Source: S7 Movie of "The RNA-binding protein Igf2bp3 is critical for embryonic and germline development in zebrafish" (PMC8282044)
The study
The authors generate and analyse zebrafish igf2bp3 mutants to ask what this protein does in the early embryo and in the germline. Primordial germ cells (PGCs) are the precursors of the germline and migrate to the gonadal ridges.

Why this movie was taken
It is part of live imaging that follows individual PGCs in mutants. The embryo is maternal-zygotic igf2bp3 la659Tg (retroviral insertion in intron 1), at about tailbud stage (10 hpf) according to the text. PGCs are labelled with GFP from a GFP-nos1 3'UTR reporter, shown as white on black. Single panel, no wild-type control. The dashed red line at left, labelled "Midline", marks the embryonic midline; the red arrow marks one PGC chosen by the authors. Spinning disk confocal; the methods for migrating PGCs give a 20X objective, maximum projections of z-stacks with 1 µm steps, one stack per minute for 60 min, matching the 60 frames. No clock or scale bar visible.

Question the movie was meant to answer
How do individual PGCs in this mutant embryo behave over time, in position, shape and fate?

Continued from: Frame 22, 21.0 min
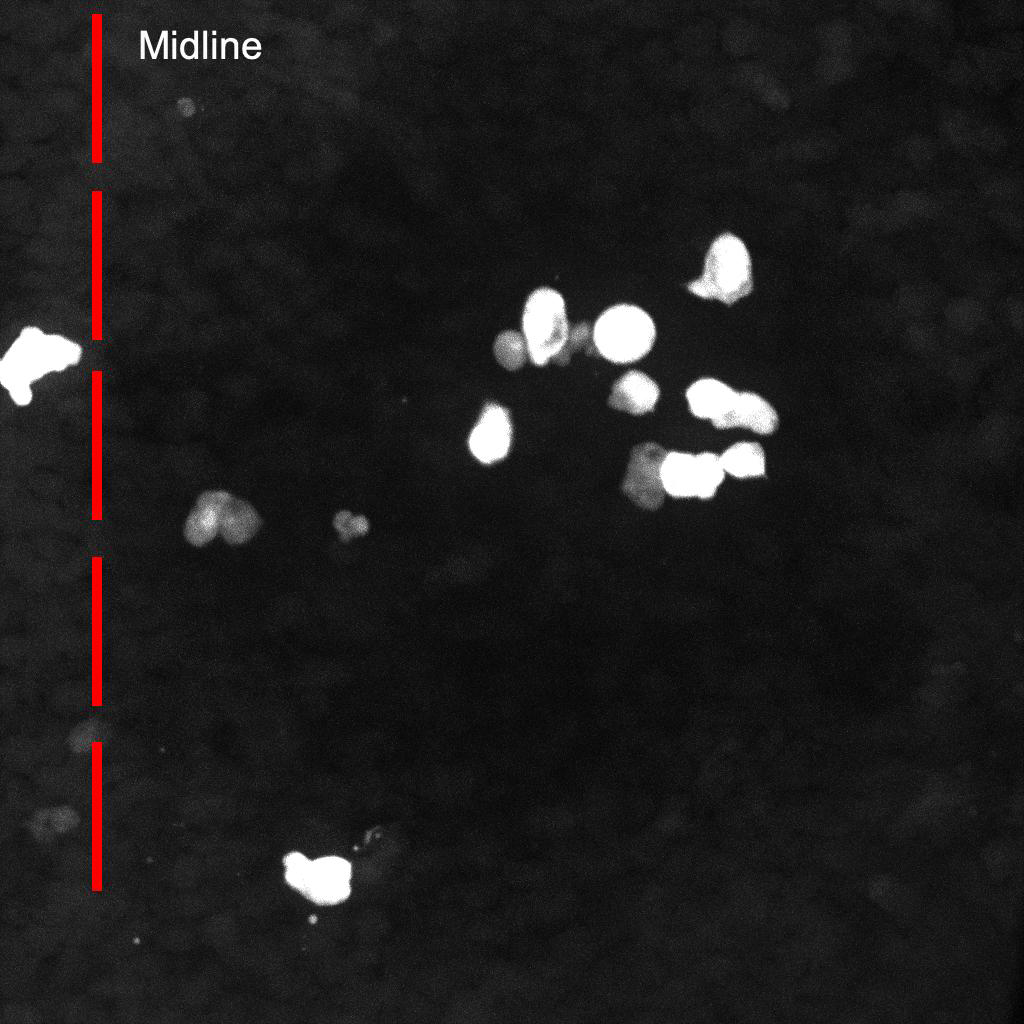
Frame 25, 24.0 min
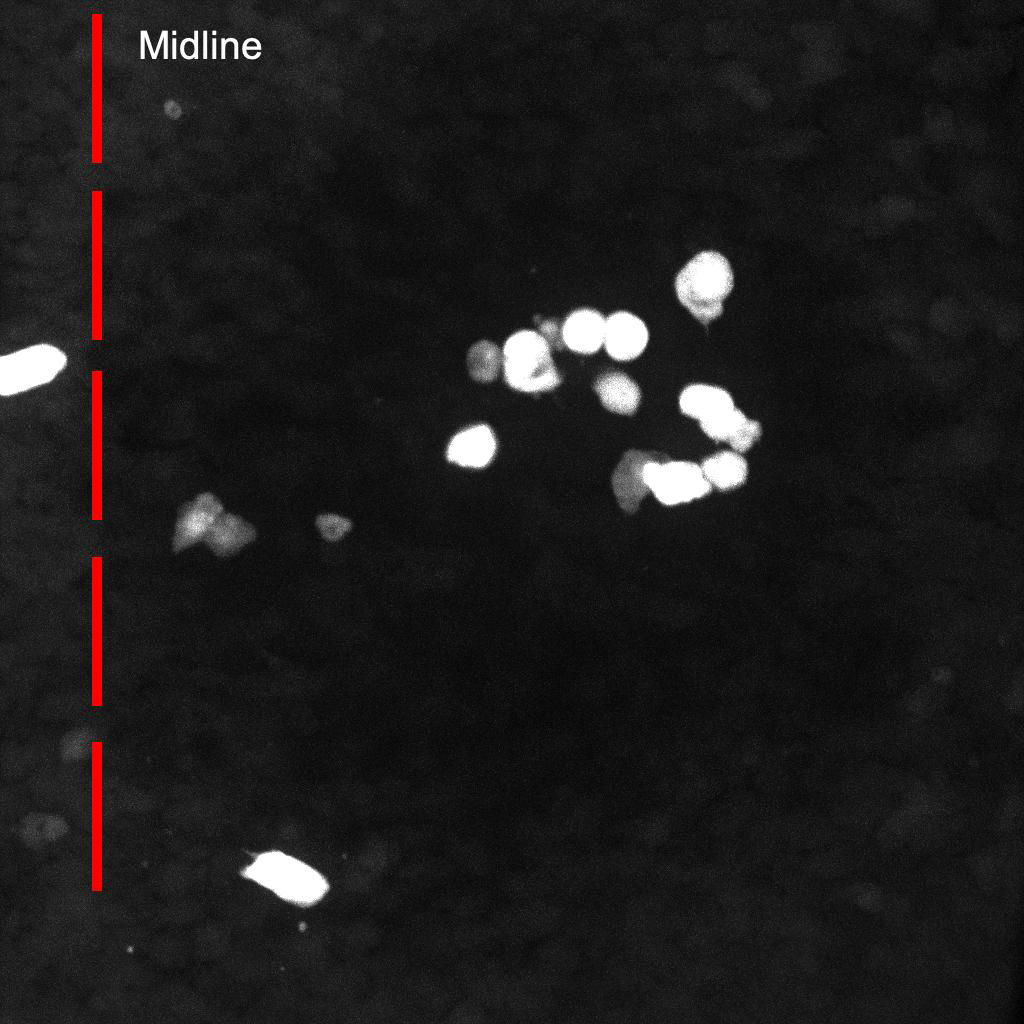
The spherical PGC divides. It is still nearly round at 22 min, elongates by 23 min, and forms two equal, bright spheres in close contact by 24 min, side by side roughly perpendicular to the midline. This smooth, symmetric split fits anaphase followed by cytokinesis, although the spindle is unlabelled and complete separation cannot be confirmed. Its stable, smooth roundness was therefore probably at least partly mitotic rounding, when cells stiffen their cortex and usually suspend migration. The pair's midpoint mainly follows the tissue drift. Proliferation therefore continues in this mutant, in sharp contrast to the dim, unequal fragments of the arrowed cell, which remain alongside.

The bright neighbour's dim pocket shifts to its lower side, where a globule was last seen separately, so engulfment remains possible but overlap or a curled lobe is not excluded. The distant cell outpaces the drift toward the midline, becoming elongated with a spiky leading end, while the strands at its rear fade.

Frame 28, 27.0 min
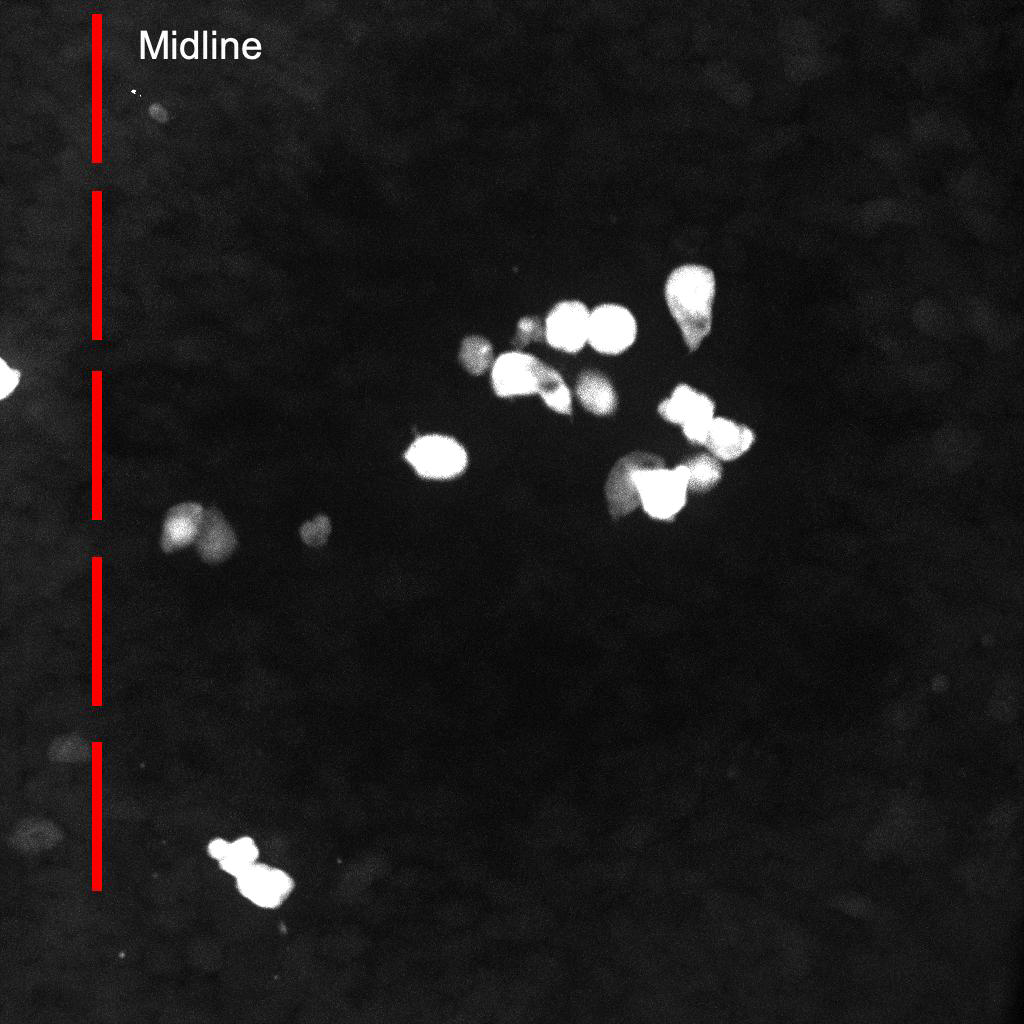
The two daughters of the dividing PGC remain round and in contact for at least three minutes, following the tissue drift. They have probably not yet restored the softer, polarised cortex needed for migration, although the daughter nearer the midline begins to lose its perfectly smooth outline.

The bright PGC beside the debris first surrounds its dim pocket completely, then stretches away from the midline with the pocket carried in the neck of its extension. This fits a vacuole or enclosed fragment. However, the PGC beyond the daughters, now drawn into a teardrop, shows a similar dim area near its tip without visible debris nearby. That weakens the engulfment reading: folded lobes or vacuoles could explain both. The arrowed cell's remnant briefly elongates and rounds again, with no further breakup.

Other PGCs move actively: the one below the debris outpaces the drift toward the midline, and the distant cell replaces its spiky front with rounded, bleb-like lobes as it advances. The cell that crossed the midline is leaving the field, still heading away from the group despite its earlier return protrusion.

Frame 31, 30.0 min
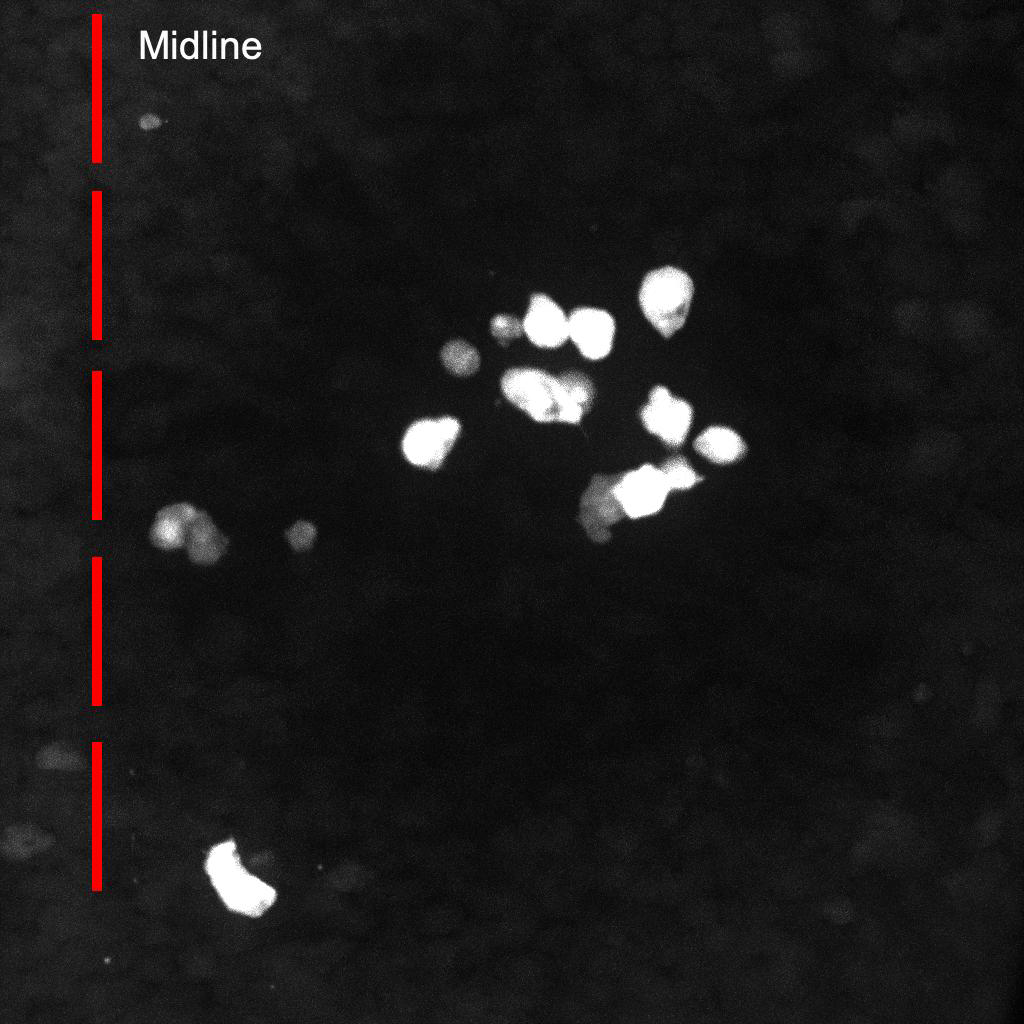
The two daughters of the divided PGC are leaving mitosis: they lose their smooth roundness by 29 min, about five minutes after splitting. One bulges to a blunt point and the other becomes angular, so cortical tension probably has relaxed enough for protrusions to return, but neither yet migrates beyond the drift.

The bright PGC beside the debris moves against the drift, away from the remnant, and overlaps a dimmer neighbour. It now holds at least two dim pockets, which fits vacuoles better than one engulfed fragment, though several inclusions or folded lobes remain possible. The arrowed cell's remnants ride along unchanged.

A dim PGC at the group's lower edge outpaces the drift, tapers at 28 min, then becomes multilobed. It could be blebbing actively or starting to break up like the arrowed cell; its pieces still look connected.

Directions remain changeable: the PGC below the debris now lags the drift and extends a lobe back toward the group, while the distant cell merges its lobes into a curved body and pauses. The cell that crossed the midline has left view.

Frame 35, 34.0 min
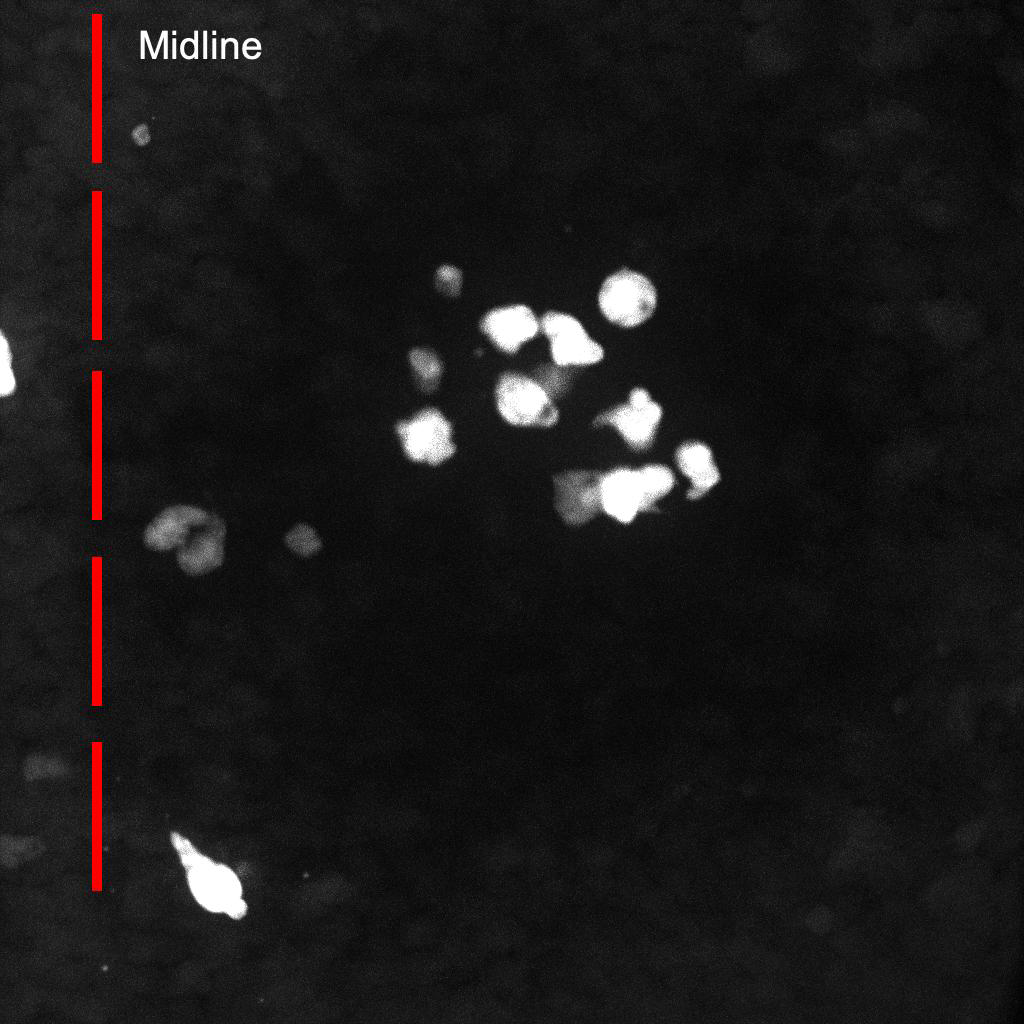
One piece of the arrowed PGC is no longer simply riding the drift: between 31 and 34 min the globule beside the daughters stretches, leaves them and moves away far faster than the surrounding cells. Neighbouring cells, perhaps epithelial cells that clear debris in early zebrafish embryos, could be pushing or carrying it, but none is labelled; residual motility is also possible. The larger remnant becomes two-lobed again.

The teardrop PGC rounds into a smooth sphere by 32 min and holds that shape, which could be mitotic rounding or only a pause. The daughters' centres move apart as both reshape, one growing a lobe away from the midline, so protrusive behaviour has returned.

The dim lower PGC becomes one broad, coherent body, favouring blebbing over breakup. The bright neighbour's inclusions resolve into one rimmed pocket at its edge, still ambiguous. The distant cell's needle-like protrusion toward the midline thickens, probably as cytoplasm enters. A bright cell reappears across the midline against the drift, possibly the one that left.

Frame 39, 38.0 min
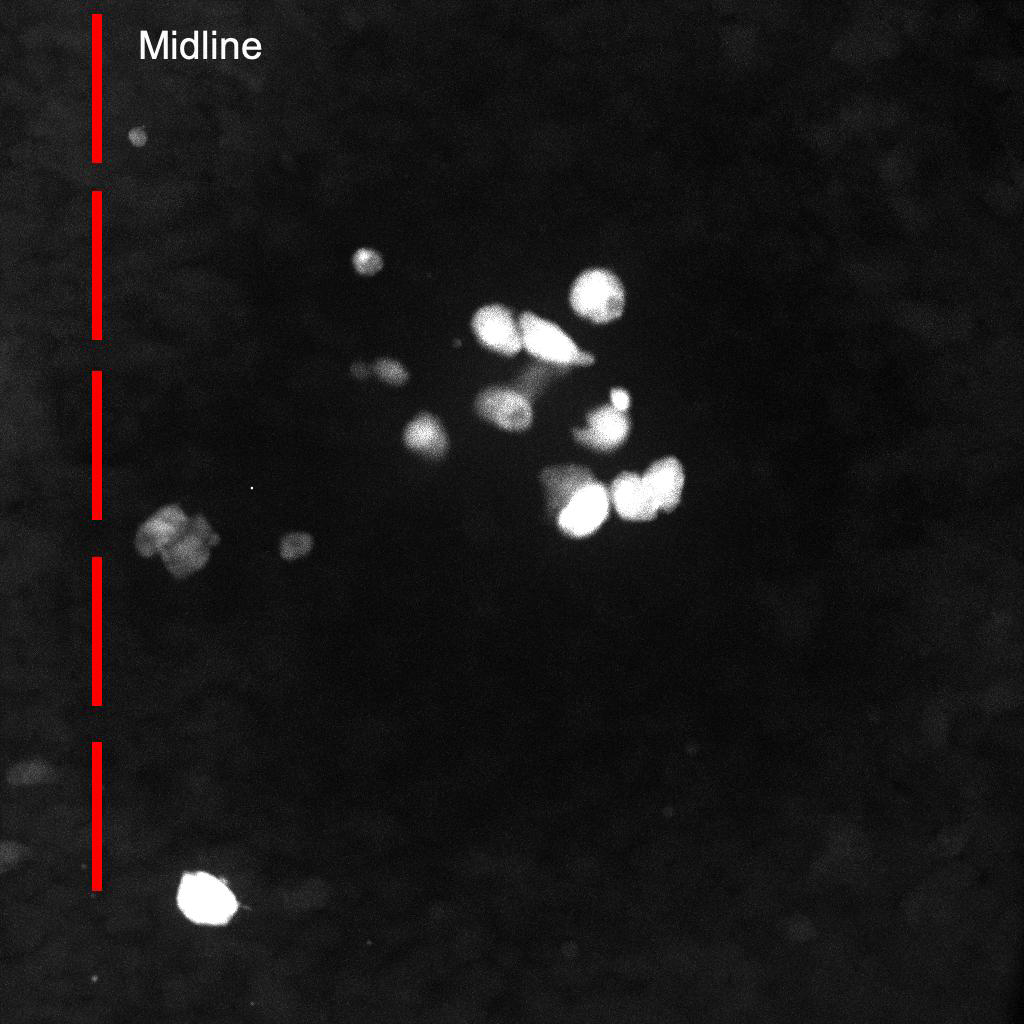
The arrowed PGC's remains are deforming and dispersing again. The larger remnant stays one body until 37 min, then by 38 min pushes a faint lobe toward the midline through a thin neck, still joined to it. The other globule outruns the drift until about 37 min, at nearly half a PGC diameter per minute, then slows sharply as a smooth sphere, though still somewhat ahead of the tissue. Such a burst and slowing fits transport or handling by an unlabelled neighbour better than sustained migration: in younger zebrafish embryos, surface epithelial cells push apoptotic bodies about with long protrusions (PMC13522565). Uptake is not visible here.

Surviving PGCs continue changing state. The daughter farther from the midline draws into a spindle with a thin tip, while its sister rounds. The distant cell withdraws its needle and becomes compact, probably pausing. The other sphere has not divided. One outer PGC carries a round bleb on a neck so narrow that it may be pinching off, and near the outer edge a lobe parts from its bright body, which could be an overlapping cell or a division.

Dimming in two PGCs nearest the remnant could reflect greater depth, so it is not evidence of death.

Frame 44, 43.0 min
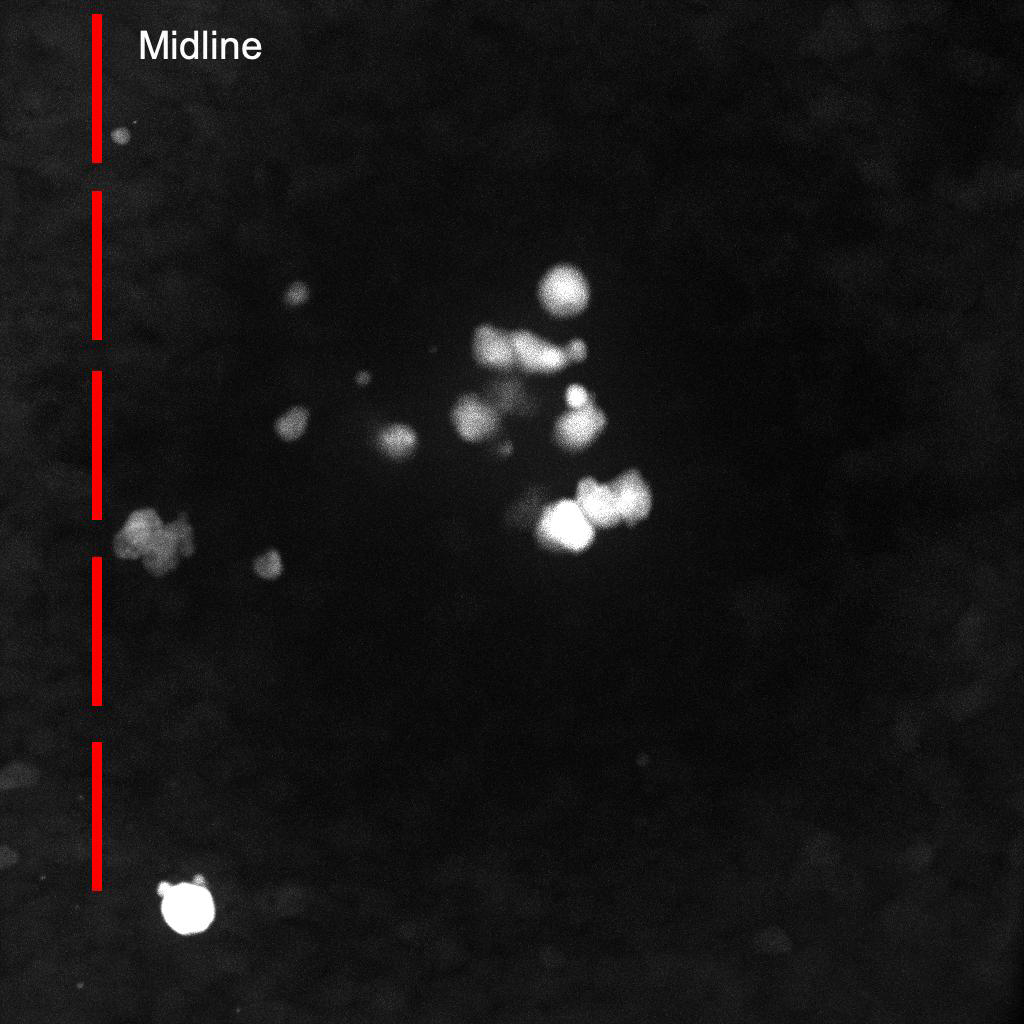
The arrowed PGC's larger remnant squeezes through a narrow neck: the faint lobe toward the midline fills by 39 min as the opposite lobe shrinks, and by 40 min most of the body lies on the midline side, leaving only a speck behind. The body then elongates and moves obliquely toward the midline at about three times the drift, while the speck only drifts. The other globule also outruns the drift on a similar course, shrinking and dimming. A shared direction suggests handling by unlabelled neighbours, but residual contractility could explain the squeezing. Dimming could mean degradation or greater depth.

The distant PGC rounds up and forms small blebs on changing sides while merely drifting. This fits either the apolar pause of wild-type PGCs, when protrusions form in all directions without migration (PMC8260996), or rounding for mitosis. The spindle-shaped daughter's tip becomes a rounded bleb, and the other PGC's necked bleb stays attached. A central PGC puts out a lower lobe, and a small dim body lies apart beside it from 42 min, perhaps shed. The other sphere remains round and undivided.

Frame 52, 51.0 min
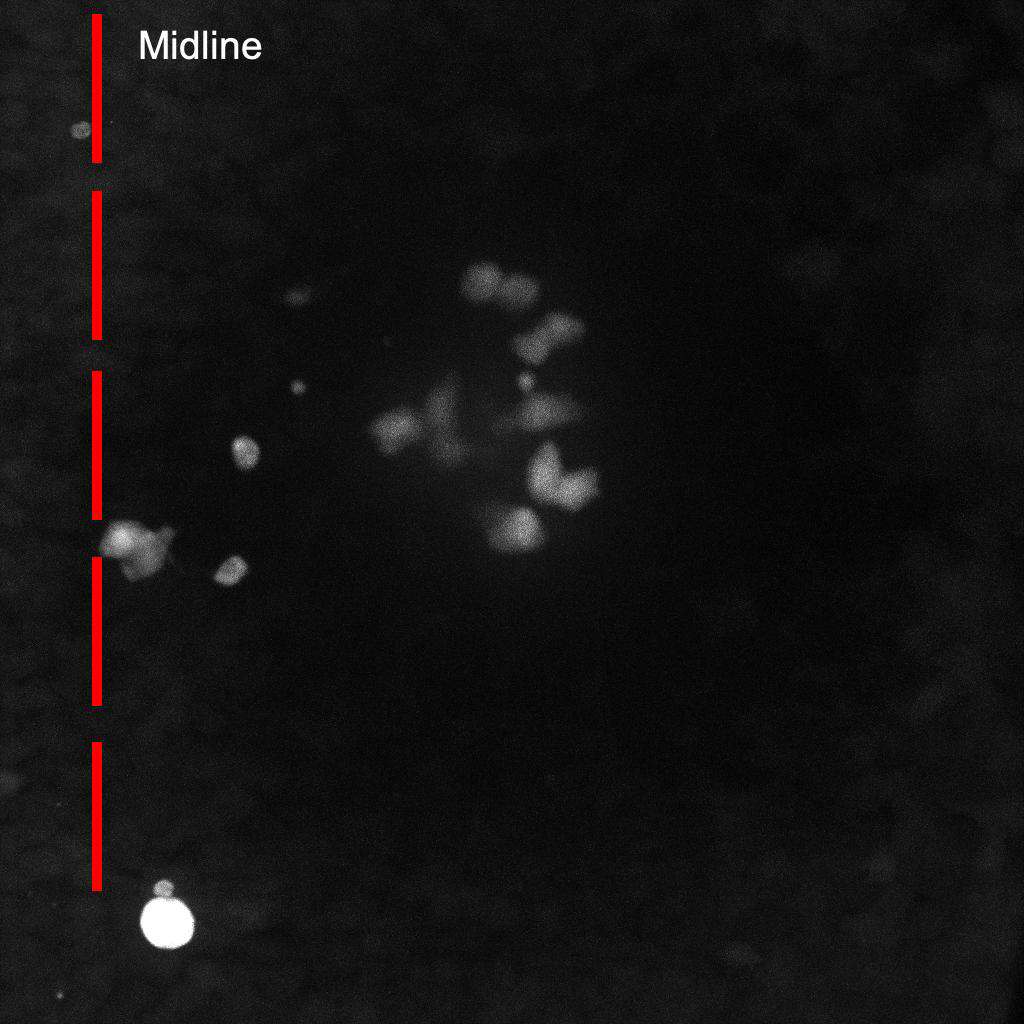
A second PGC divides, so its long roundness was probably mitotic rounding rather than a pause. It stays spherical until 46 min, elongates at 47–48 min, and forms two similar, round daughters by 50 min, roughly perpendicular to the midline like the first division. Zebrafish PGCs normally divide about three times on their way to the gonad (PMC8260996), so this argues against general proliferative failure, though there is no control for the rate.

The clustered PGCs dim and blur together while the cells nearer the midline do not. Embryo rolling or increasing depth explains this better than a shared loss of reporter or cell death.

The arrowed cell's probable remains stay compact, without clear clearance. The globule that had been outrunning the drift fades almost to background by 45 min; from 46 min a faint body lies slightly farther from the midline, against the drift. If it is the same piece, it has been moved deeper and back, which again suggests handling by neighbours. The larger remnant slows toward the drift after about 45 min.

One apparent daughter of the first division fills its tip bleb by 44 min and shifts outward into it by 46 min, as bleb-driven movement would. Another PGC's necked bleb looks detached by 51 min, perhaps shed cytoplasm. The distant cell stops most blebbing and becomes smooth, with one small bud remaining. The lobed dim body near the midline gathers a rounded front toward it and trails a thin process, but gains little on the drift.

